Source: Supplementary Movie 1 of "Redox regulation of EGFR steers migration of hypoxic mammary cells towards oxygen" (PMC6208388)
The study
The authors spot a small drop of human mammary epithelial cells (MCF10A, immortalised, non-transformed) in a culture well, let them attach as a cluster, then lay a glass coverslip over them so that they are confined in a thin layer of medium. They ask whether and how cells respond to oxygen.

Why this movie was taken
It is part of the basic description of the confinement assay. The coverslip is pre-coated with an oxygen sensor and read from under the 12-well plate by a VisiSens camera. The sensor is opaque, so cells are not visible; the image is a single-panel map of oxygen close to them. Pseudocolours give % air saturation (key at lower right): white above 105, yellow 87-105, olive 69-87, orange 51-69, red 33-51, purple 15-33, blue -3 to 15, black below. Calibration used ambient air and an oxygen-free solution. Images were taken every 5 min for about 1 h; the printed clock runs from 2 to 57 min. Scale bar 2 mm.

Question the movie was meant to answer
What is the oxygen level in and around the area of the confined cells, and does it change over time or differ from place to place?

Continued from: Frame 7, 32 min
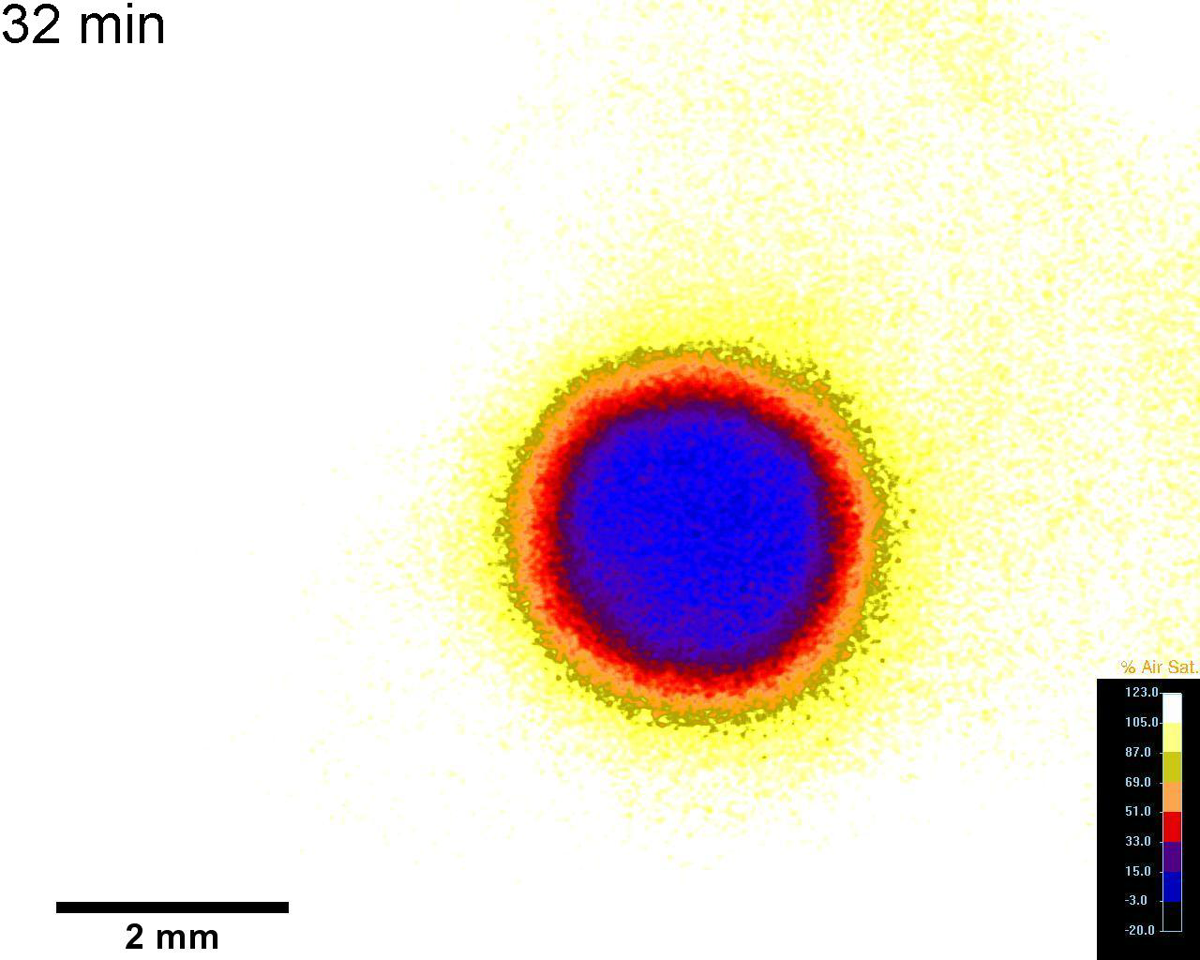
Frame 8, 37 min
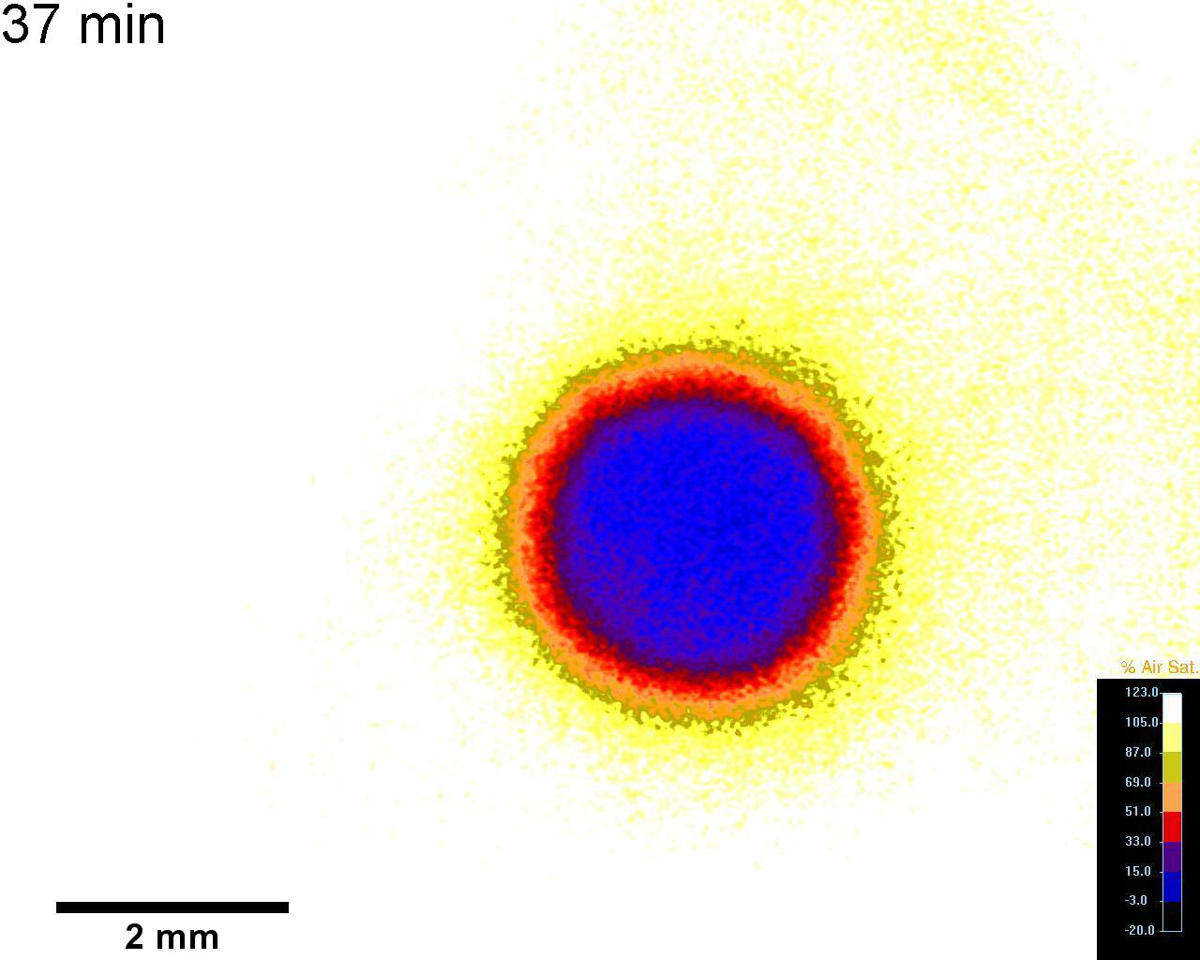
The MCF10A cluster remains a strong oxygen sink that is still creeping outward. Over these five minutes the area below 33% air saturation has widened by about 0.08 mm and the 69-87% rim by about half as much, around nearly the whole edge. Distant medium reads the same as before, which argues against a sensor-wide shift, so respiration still uses slightly more oxygen than arrives. Each interval since the centre emptied has brought less growth than the one before, as expected when a steepening gradient carries more oxygen inward.

One sector of the core has stayed less depleted since early in the movie, with more 15-33% points than the rest. Fewer cells there could explain it, but the medium beyond that side also reads higher, so a sensor offset or a shorter route to fresh oxygen is equally plausible.

Central cells have now spent about 20 minutes in severe hypoxia. In other cells, HIF-1α can begin accumulating on this timescale, with transcriptional changes following later, but this map cannot show either.

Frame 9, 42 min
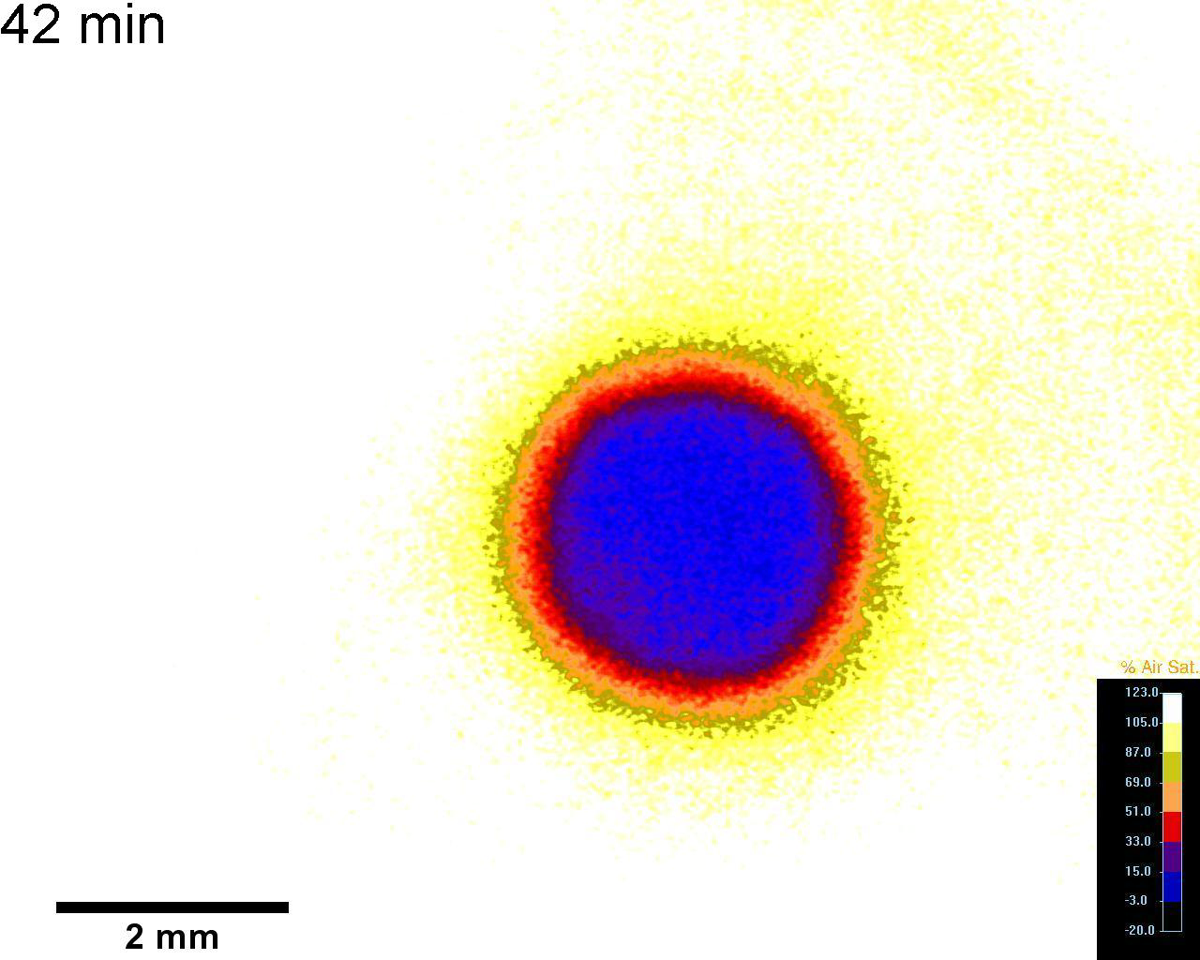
The MCF10A cluster remains a strong sink, and slow net depletion is still moving its margin outward. The area below 33% air saturation has widened by roughly 0.06 mm, to about 2.6 mm, and the outer rim by about 0.04 mm. The advance occurs on all sides, a little more toward the less depleted sector. The distant medium is steady, so a change in the whole sensor is unlikely to explain it.

Slow creep would be expected even if respiration were constant. A sink in a thin layer keeps drawing on medium farther out, so its surroundings adjust long after the centre has been emptied. Cells migrating outward could also widen it, but five minutes is too short for epithelial movement to contribute much.

The less depleted sector of the core has persisted through another frame. It is therefore not random flicker, but local cell density, supply and sensor offset still cannot be told apart.

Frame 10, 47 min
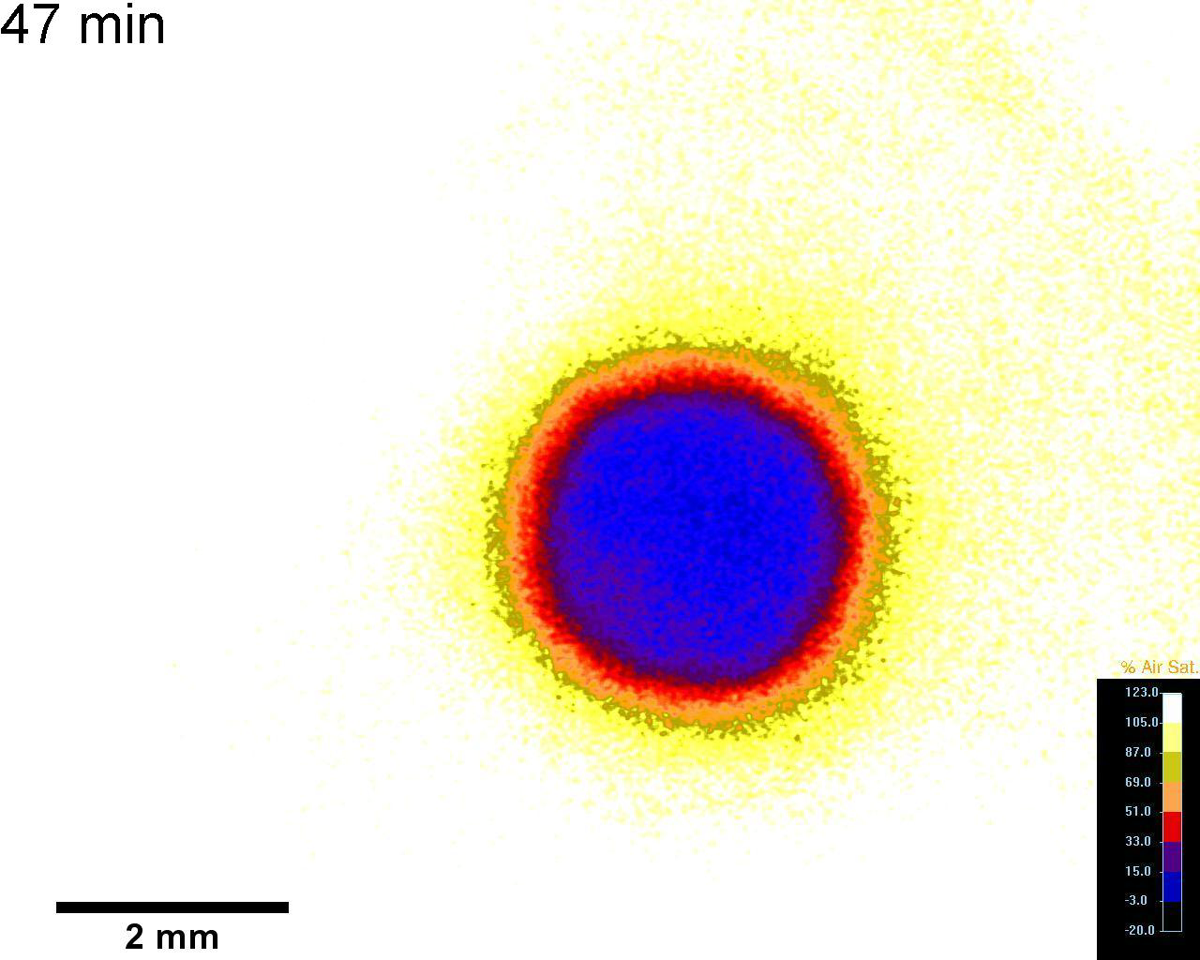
The MCF10A cluster is still taking slightly more oxygen than reaches it. The area below 33% air saturation has widened by about another 0.06 mm, to roughly 2.6 mm, and the 69-87% rim by about 0.04 mm, around the whole edge. The core remains mostly at -3 to 15%. The margin's creep therefore continues at nearly the same slow pace, and the 87-105% zone outside it is thickening too.

Oxygen climbs from 33% to 87% within roughly 0.4 mm, and from 15% within about 0.75 mm, so a cell's position can determine whether it experiences severe or mild hypoxia. That steep slope shows the sink is still active, and argues against widespread loss of respiration or viability. It cannot exclude a moderate cut in respiratory capacity: where delivery sets the rate, spare mitochondrial capacity could hide it.

The less depleted sector persists without resolving its cause.

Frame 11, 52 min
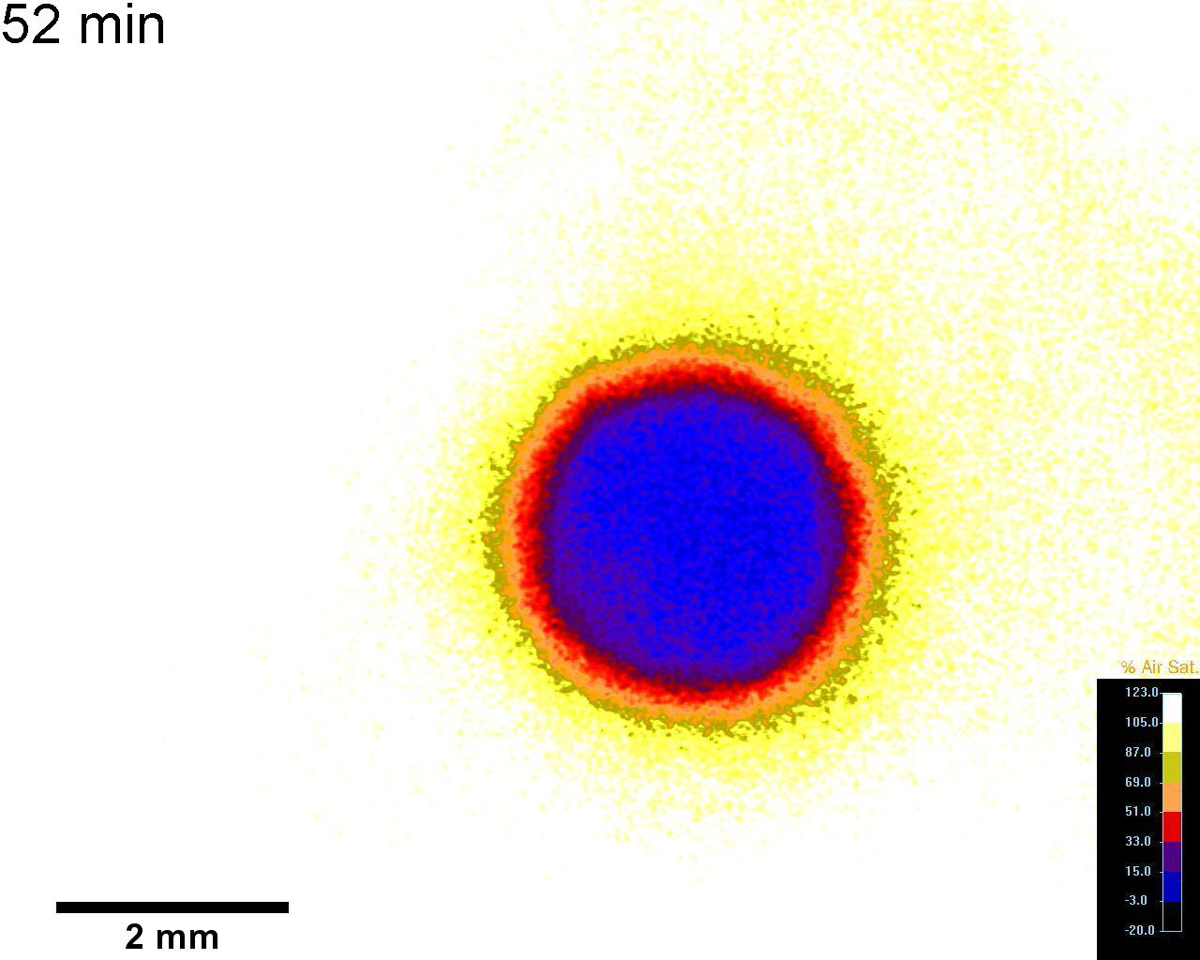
The MCF10A cluster's oxygen sink is growing at the slowest pace so far, but it has not stopped. The area below 33% air saturation has widened by about 0.05 mm, to 2.7 mm, and the 69-87% rim by about 0.04 mm. The margins move outward on opposite sides alike, which registration drift would not produce. The core is still mostly at -3 to 15%, and its less depleted sector contains slightly fewer 15-33% points than five minutes ago. Nothing here suggests that respiration is falling.

The sensor sits on the coverslip above the cells. Across a layer roughly 100 µm thick, oxygen would mix vertically within seconds, so the map probably tracks what the cells experience, although those at the floor may see slightly less. Central cells have now had about 35 minutes of sustained severe hypoxia, probably long enough to begin oxygen-sensing responses, but none is visible here. The cause of the less depleted sector remains unexplained.

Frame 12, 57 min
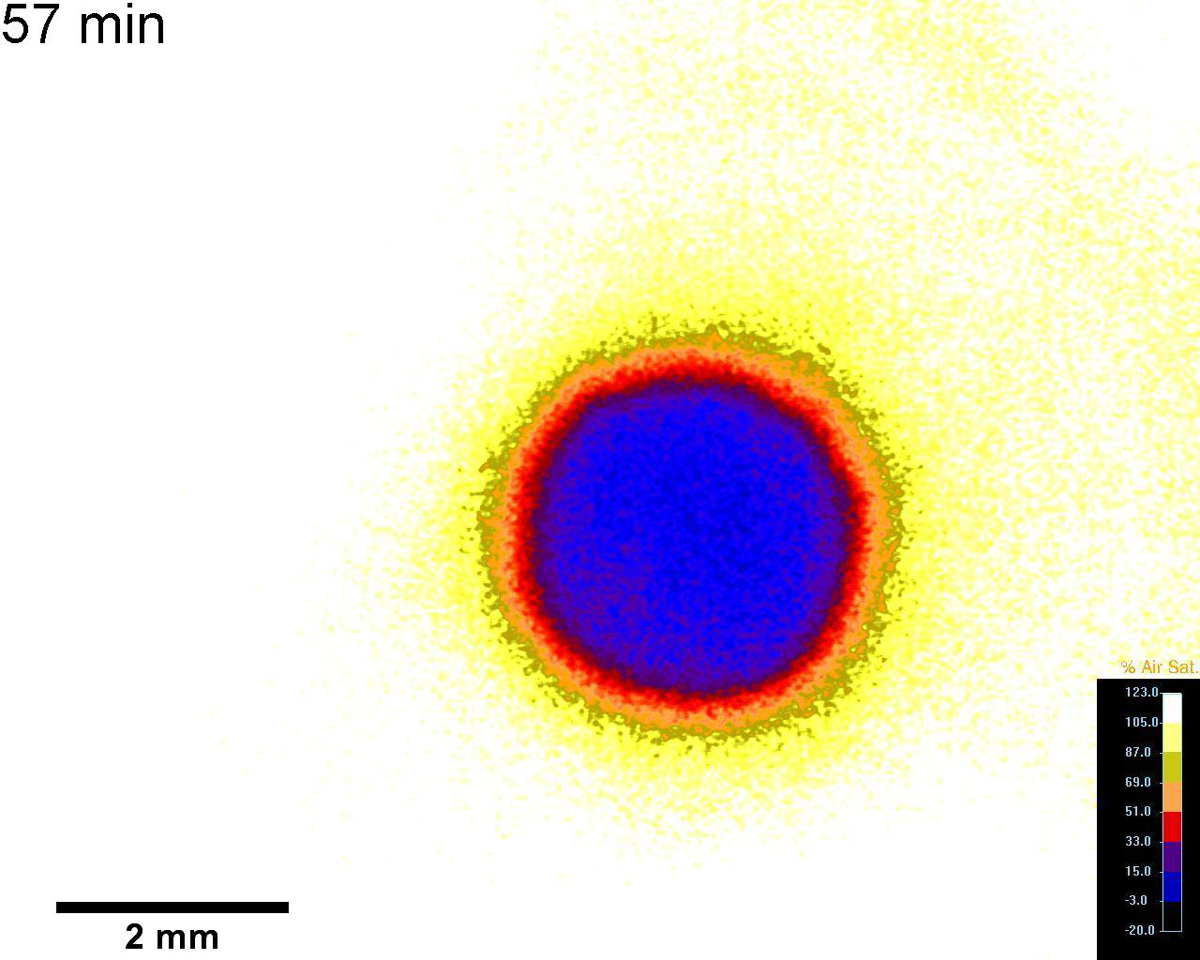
The MCF10A cluster is still drawing more oxygen than diffusion returns, so the sink is near balance but not yet fixed. The area below 33% air saturation and the 69-87% rim have each widened by roughly 0.12 mm, about twice as much as in the previous interval. Both moved outward on all sides, which registration drift would not produce, and the 87-105% halo around them is denser.

The core is also more uniformly at -3 to 15%, with the less depleted sector fainter. Distant medium reads slightly lower too, so a small sensor-wide shift could explain part of this larger step. The slower growth before it, against a steady background, does not need that explanation. Either way, respiration shows no sign of collapsing.

Over the hour, confinement took the centre from mild deprivation to severe hypoxia within about 20 minutes. The cluster now sits in a persistent gradient that climbs from 33% to 87% within about 0.4 mm. That could give cells a directional cue: confined MCF10A cells are known to migrate toward oxygen (PMC9667613), but whether these cells sense or follow it needs visible cells.

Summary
Confined MCF10A cells respire in a thin layer of medium whose overhead oxygen supply is blocked by the coverslip, so replenishment must come mainly from the sides. At 2 min a patch about 1.7 mm wide read mostly 51-69% air saturation, within a wider deficit of about 2.5 mm. The centre then fell by roughly one 18% band every 5 min, and by 17 min a core about 1.1 mm wide was at -3 to 15%. This near-constant decline fits mitochondria that were not yet oxygen-limited. From about 22 min depletion was mainly outward and increasingly slow, as inward diffusion approached demand.

Balance was never complete. The low-oxygen area widened around its edge in every interval: between 17 and 57 min, the region below 33% grew from about 1.9 to 2.8 mm and the 69-87% rim from about 3.1 to 3.65 mm. The persistent gradient shows that oxygen was still being consumed at 57 min. Respiration was probably supply-limited centrally, although reduced demand cannot be excluded.

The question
The movie clearly shows that oxygen changes in time and space. Beneath the sensor, the centre goes from about 50-69% air saturation at 2 min to below 15% by 17 min, and stays there at 32, 42 and 57 min. Around this core, oxygen at 57 min rises from 15% to 87% over about 0.75 mm, the steepest part (33-87%) within about 0.4 mm. Medium farther away remains near ambient. The low-oxygen area keeps widening slowly to 57 min.

Two parts are answered only partly. The lowest band spans zero, so the core is severely hypoxic but not demonstrably anoxic. The cells are hidden; clusters in this kind of assay are about 2.6-2.8 mm wide (PMC9667613 and a companion movie), so the gradient probably spans the cluster's margin, but neither the oxygen at the actual edge nor any cellular response can be assigned.

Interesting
First, the cluster's centre was already about 30-50% below ambient at 2 min, although the later rate explains only about 7% in that time. The cells may have depleted the medium nearby before confinement, or the clock may have started late; a later study with this assay began reading about 5 min after confinement (PMC9667613). Confidence is moderate. Test: record oxygen at the cells before and during coverslip placement.

Second, the boundary is steeper and slower than lateral diffusion through water alone would readily produce. A simple estimate, for sinks strong enough to empty the centre, puts the 87% contour at least 3 mm from the centre by about 20 min; the movie shows about 1.6 mm. Oxygen stored in or leaking through the plastic and sensor could hold it. I am fairly sure of the mismatch, but not its cause. Test: compare glass-bottom wells and a cell-free enzymatic sink against a diffusion model.

Third, the region below 33% advanced about 0.45 mm per side in 40 min, or about 11 µm/min on average, slowing to about 5 µm/min by 52 min. In a companion movie the leading confined cells advanced only about 1 µm/min, so depletion likely spreads ahead of the cells. It could provide a directional cue: in this assay, MCF10A cells migrate toward oxygen independently of the HIF pathway (PMC9667613). Confidence is high for the speed difference, moderate for a cue in these cells, which are not visible. Test: track labelled cells beneath a transparent sensor, with and without respiratory inhibitors.

